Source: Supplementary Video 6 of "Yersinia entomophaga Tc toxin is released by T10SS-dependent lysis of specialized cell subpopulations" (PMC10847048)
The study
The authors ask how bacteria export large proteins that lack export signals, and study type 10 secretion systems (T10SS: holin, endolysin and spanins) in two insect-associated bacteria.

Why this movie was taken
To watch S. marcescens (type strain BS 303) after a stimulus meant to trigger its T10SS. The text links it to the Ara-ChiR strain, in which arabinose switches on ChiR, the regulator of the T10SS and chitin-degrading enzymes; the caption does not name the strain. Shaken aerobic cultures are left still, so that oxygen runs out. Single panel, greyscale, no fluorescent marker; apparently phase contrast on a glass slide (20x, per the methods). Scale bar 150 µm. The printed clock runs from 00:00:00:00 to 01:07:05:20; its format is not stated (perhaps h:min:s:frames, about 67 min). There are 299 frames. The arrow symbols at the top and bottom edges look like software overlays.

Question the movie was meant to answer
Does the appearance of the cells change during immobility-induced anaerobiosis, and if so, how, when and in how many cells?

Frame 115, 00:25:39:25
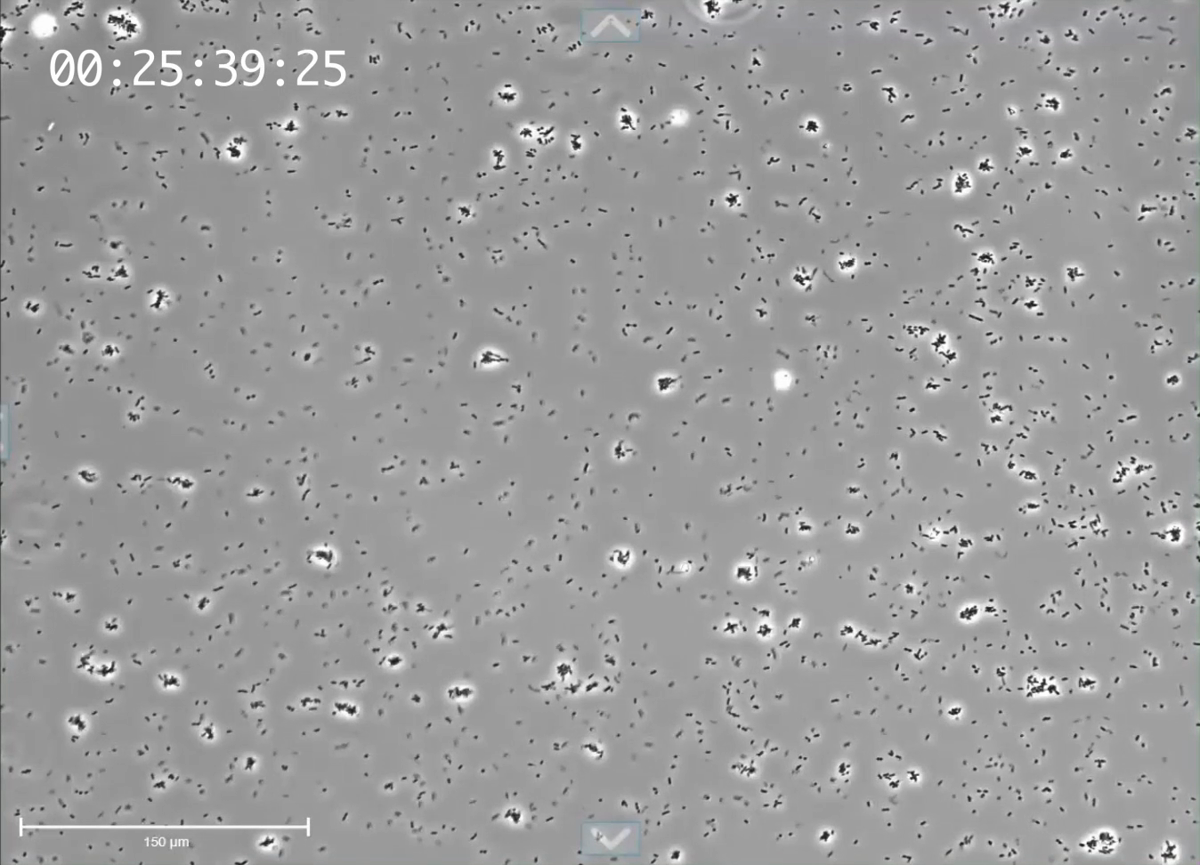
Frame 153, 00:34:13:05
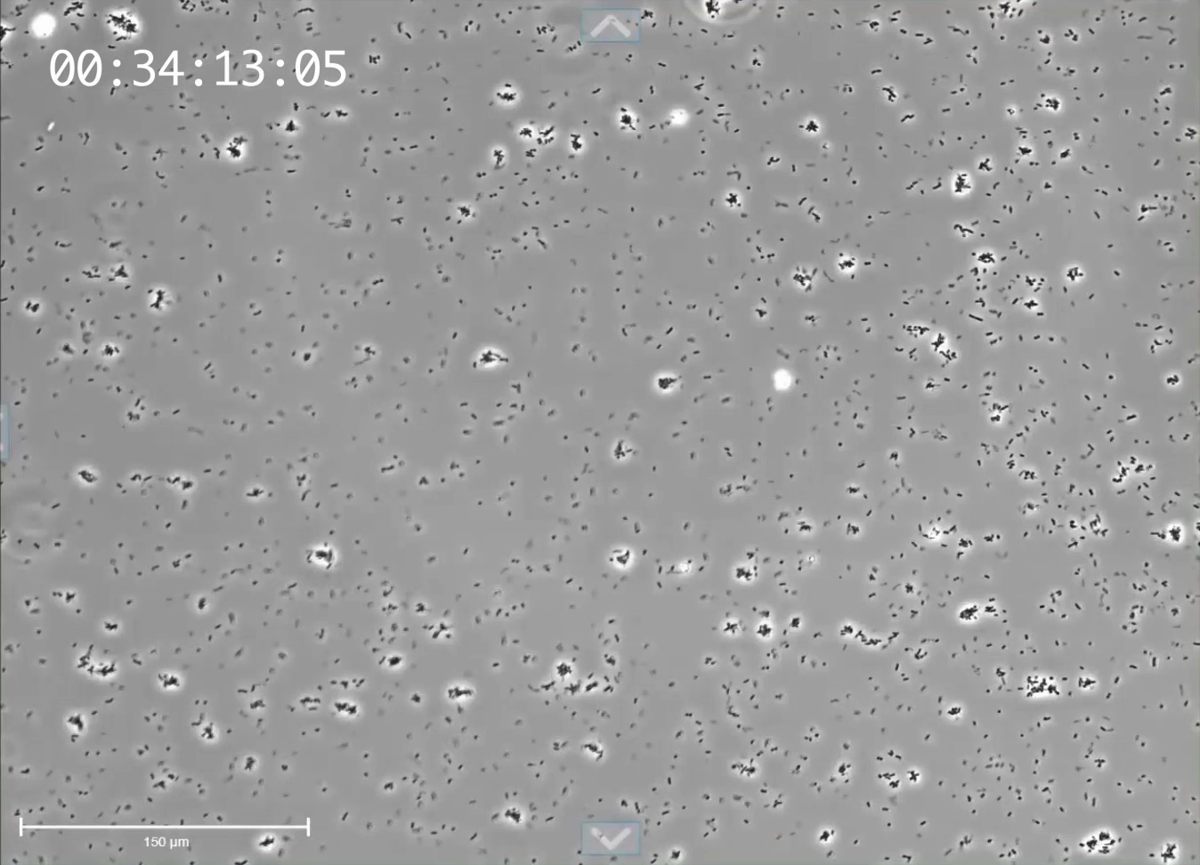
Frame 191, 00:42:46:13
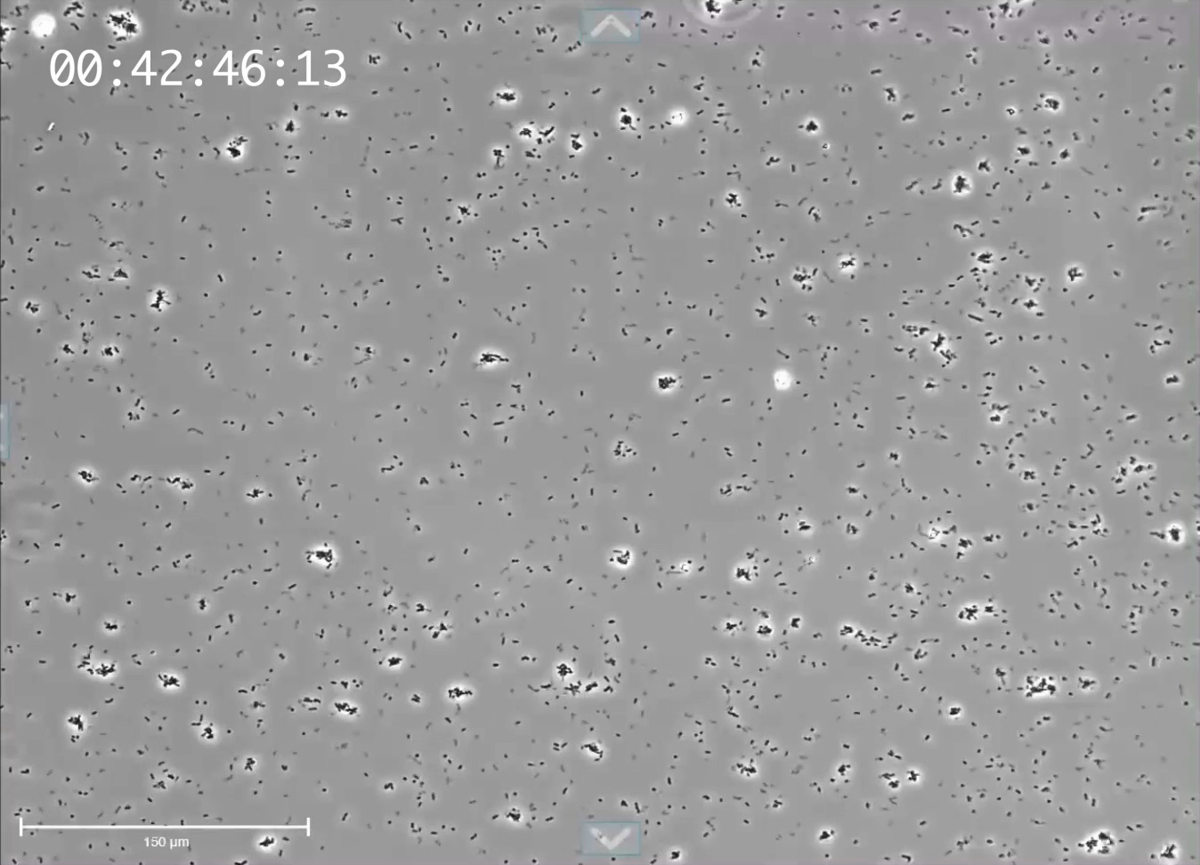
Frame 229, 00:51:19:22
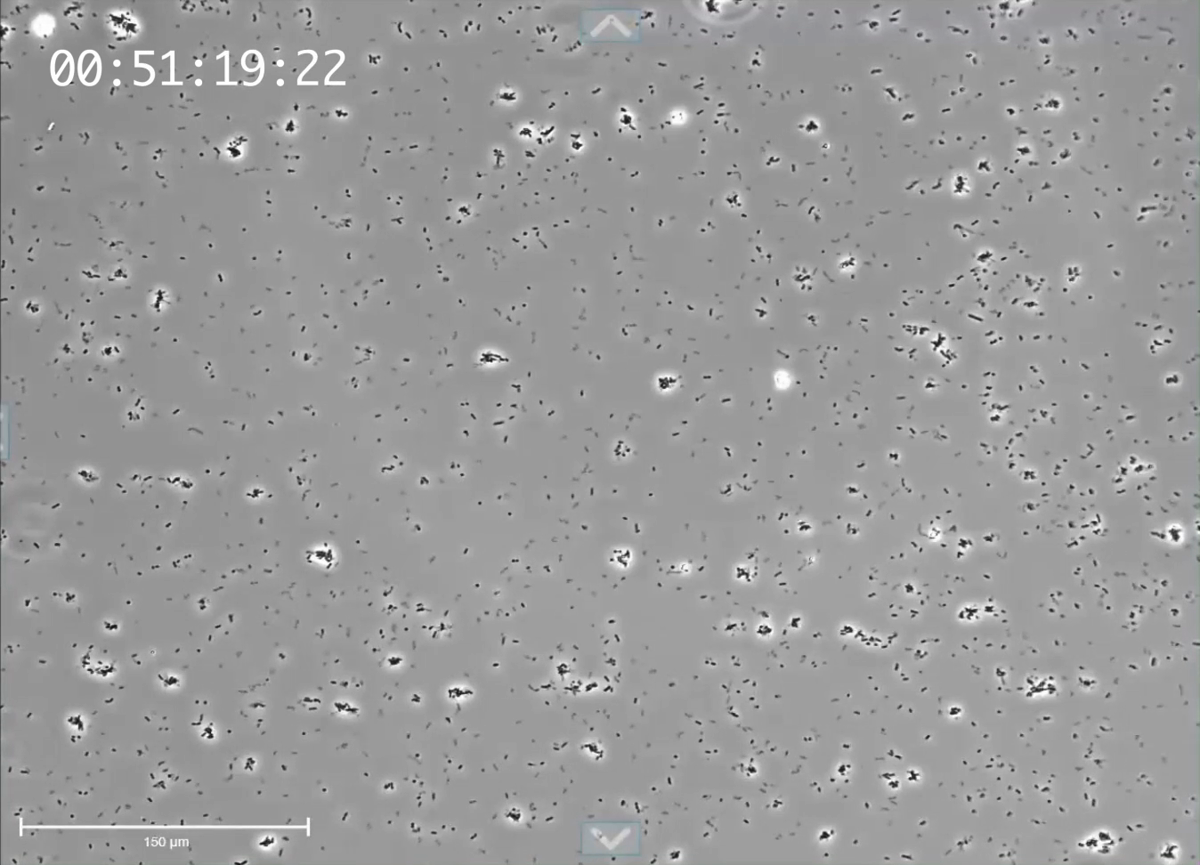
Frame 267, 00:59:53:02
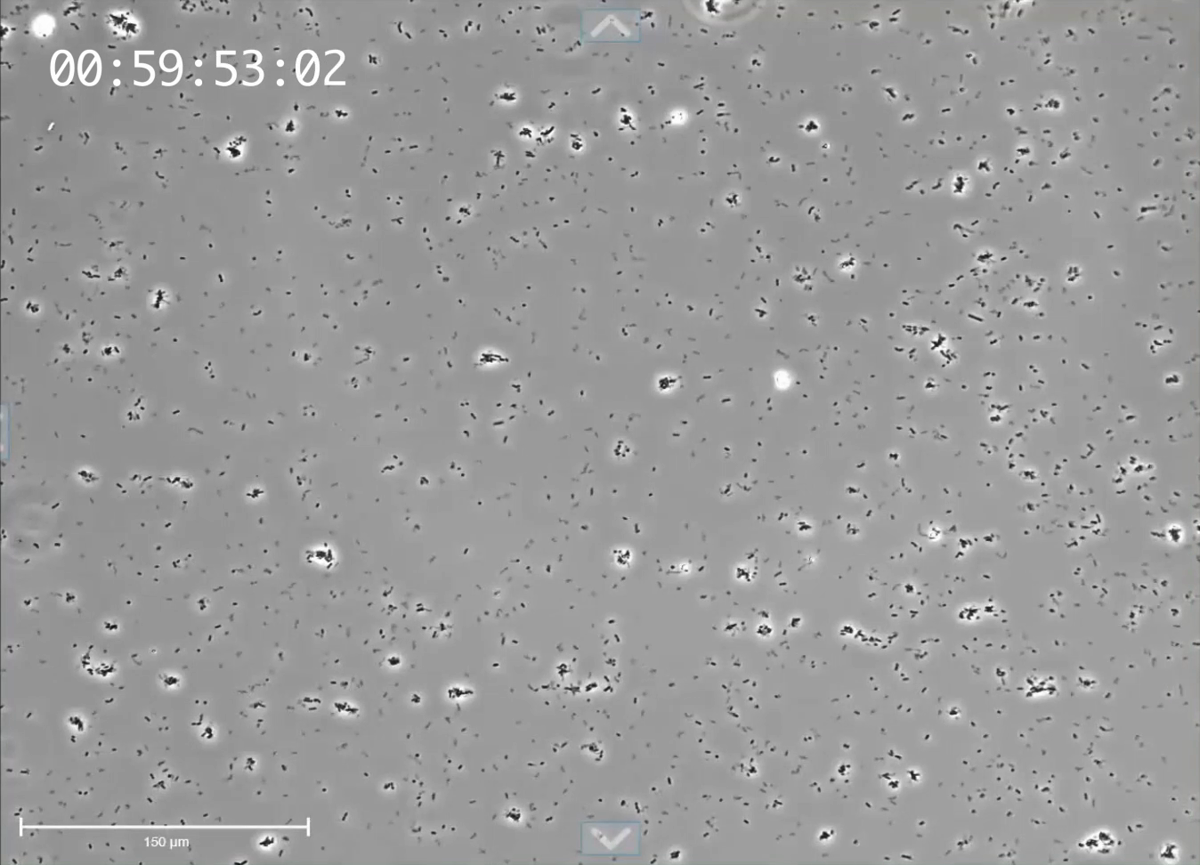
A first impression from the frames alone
Ghosts are often longer and more angular than the dense dot they came from, so the cytoplasm may have shrunk inside an envelope that kept its length. Frames: many rods shorten to dense dots, then turn into pale bodies that are often longer, bent or angular. Inference: a cell whose wall was fully cut should become a sphere and leave a round or collapsed ghost. An elongated ghost suggests instead that the envelope partly kept its rod form while a dense cytoplasm contracted within it, and became visible only when the density was lost. That would place inner-membrane failure or water loss before wall failure, a different order from the wall-first reading in the notes. Tipping, flattening on the glass and the difficulty of seeing a thin envelope beside a dark body at 20x are rival explanations.

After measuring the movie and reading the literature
Round dying Serratia leave longer, paler ghosts
In one movie, 54 of 66 isolated Serratia cells that were round just before fading left a pale remnant more than 1.2 times longer than the dot, but the remnants did not reliably point the way the original rod did, so a hidden rod-shaped shell is not supported, though it is not ruled out.

The cause of this change cannot be tested here: nothing marks wall or membranes, no S. marcescens mutant movie exists, and Fig. 5c could not be opened. What follows concerns isolated cells in one movie.

The observation holds. Of 102 late fades, 66 came from cells that were round just before; in 54 of those 66 the ghost was more than 1.2 times longer than the dot, median 1.48. The same dots dimmed to ghost brightness in real noise gave 1.00. The effect appears at both focal settings. Two limits apply. Only about a third of these ghosts are clearly elongated and a third stay round. And rods that fade as rods lengthen too, though less: 1.11 and 1.16, with 38% above 1.2.

Late round cells are linked to later fading: 60 of 99, against 38 of 270 rods. None of 43 tracked cells returned to a rod before fading. But early round cells were less likely to fade than rods (9 of 38 against 273 of 580), and a few unfaded round cells ended elongated. So roundness is not always a step toward lysis, and many cells fade without it.

A surviving rod envelope should point where the rod pointed. Cells that faded non-round kept direction (mean cos2θ 0.75). Ghosts of round cells did not follow the starting rod (0.09±0.12) and followed the last rod only weakly (0.23±0.14); pivoting could weaken this test. No pale lobe of full ghost contrast lay beside the dot on the ghost axis, but one of half contrast or less would be missed, and a small excess on the original axis (2.05±0.88) leans the reader's way. So does the ghost's length, back at the original rod's (1.05), and the lack of measured widening on rounding (n=10). A rod on end that falls flat would explain the last two as well.

Yersinia fades directly from rods, with almost no lengthening (1.03, 61 cells), so the step is not shared by the one other lysis movie.

I favour rounding after wall cutting, then rupture into a spread remnant, at about even odds; this is inferred. The paper's text counts lysed cells and describes vesicle clusters, and inner-membrane detachment in Yersinia, without rounding or length change in S. marcescens. Rounding before endolysin-driven explosion is known in Pseudomonas. What is left as new is a measured, longer ghost after minutes of roundness in one S. marcescens movie. It does not show that membrane failure comes before wall failure.

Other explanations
1. Retained rod-shaped envelope round a contracted cytoplasm (the reader's; about 18%). For: ghost length about the rod length (1.05), no measured widening (1.04), weak alignment with the last rod (0.23±0.14), and inner-membrane bending away from wall and outer membrane in Yersinia tomograms. Against: little direction kept; along-minus-across excess beside the dot on the future ghost axis is 1.8±1.2 grey levels (n=41) where ghosts alone give 7.0±0.9. Injected half-contrast lobes gave 5.3±1.4 and quarter-contrast 3.6±1.3, so a lobe of full contrast is excluded, one of half or less is not; the dot's halo adds uncertainty. On the frame-1 axis the excess is 2.05±0.88, about 2 standard errors above zero, which slightly favours this rival.
2. Tipping: the dot is a rod on end that falls flat at lysis (about 22%). For: unchanged width, recovered length, scrambled direction, most of the length step in one frame, early round cells that later lie down. Against: 0/43 reversals before fading and the 60/99 versus 38/270 link; a rod fixed by its pole could pass both.
3. Optics, low contrast or focus as the whole cause (about 10%). Against: dimmed dots 1.00, Yersinia 1.03, effect at both focal settings. For: 38% of rods fading as rods also lengthen >1.2; a strong-phase halo that shrinks dense dots was not modelled.

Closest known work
Nearest: PMC4834629 (passages opened): P. aeruginosa rods become round, then explode through a prophage endolysin; rounding ascribed to wall loss; round cells exclude a dead stain. Same: rod, round, lysis. Differs: 86% of round cells last <60 s, and the product is shattered fragments and vesicles. Left as new here: only the measured dot-to-longer-ghost step and a round period of minutes in one S. marcescens movie.
PMC10865782 (passages opened): lambda ghosts keep rod shape at first; spanin mutants become spheres; with EDTA 13 such cells rounded before lysing; plasmolysis-like bays at holin rafts. Precedent for wall-first rounding and for membrane retraction; no dot-to-longer-ghost measurement in the passages read.
PMC10847046 (passages opened): Yersinia 'ghost' intermediates with disturbed but persisting envelope; no rounding series in the passages returned.
PMC10101115, PMC5778951: search openings only, not opened.

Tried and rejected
Loose first event finder mixed in cells moving away, replaced. Gaussian fit failed on start values. First shoulder profile returned NaN, repaired in a check. First Yersinia matching kept mostly debris and unfaded rods, replaced by linked tracks. My impression from stills that Yersinia ghosts are much longer than their rods was not borne out: 1.03 at fading (p=0.014), median 23.5 versus 21.8 px at the end. Grey level was not used to separate upright rods from spheres. Rod-to-dot width at one focus: too few (n=10) and too blurred. In that same test 258 isolated rods stayed non-round after the refocus, so few roundings could be followed at good focus.

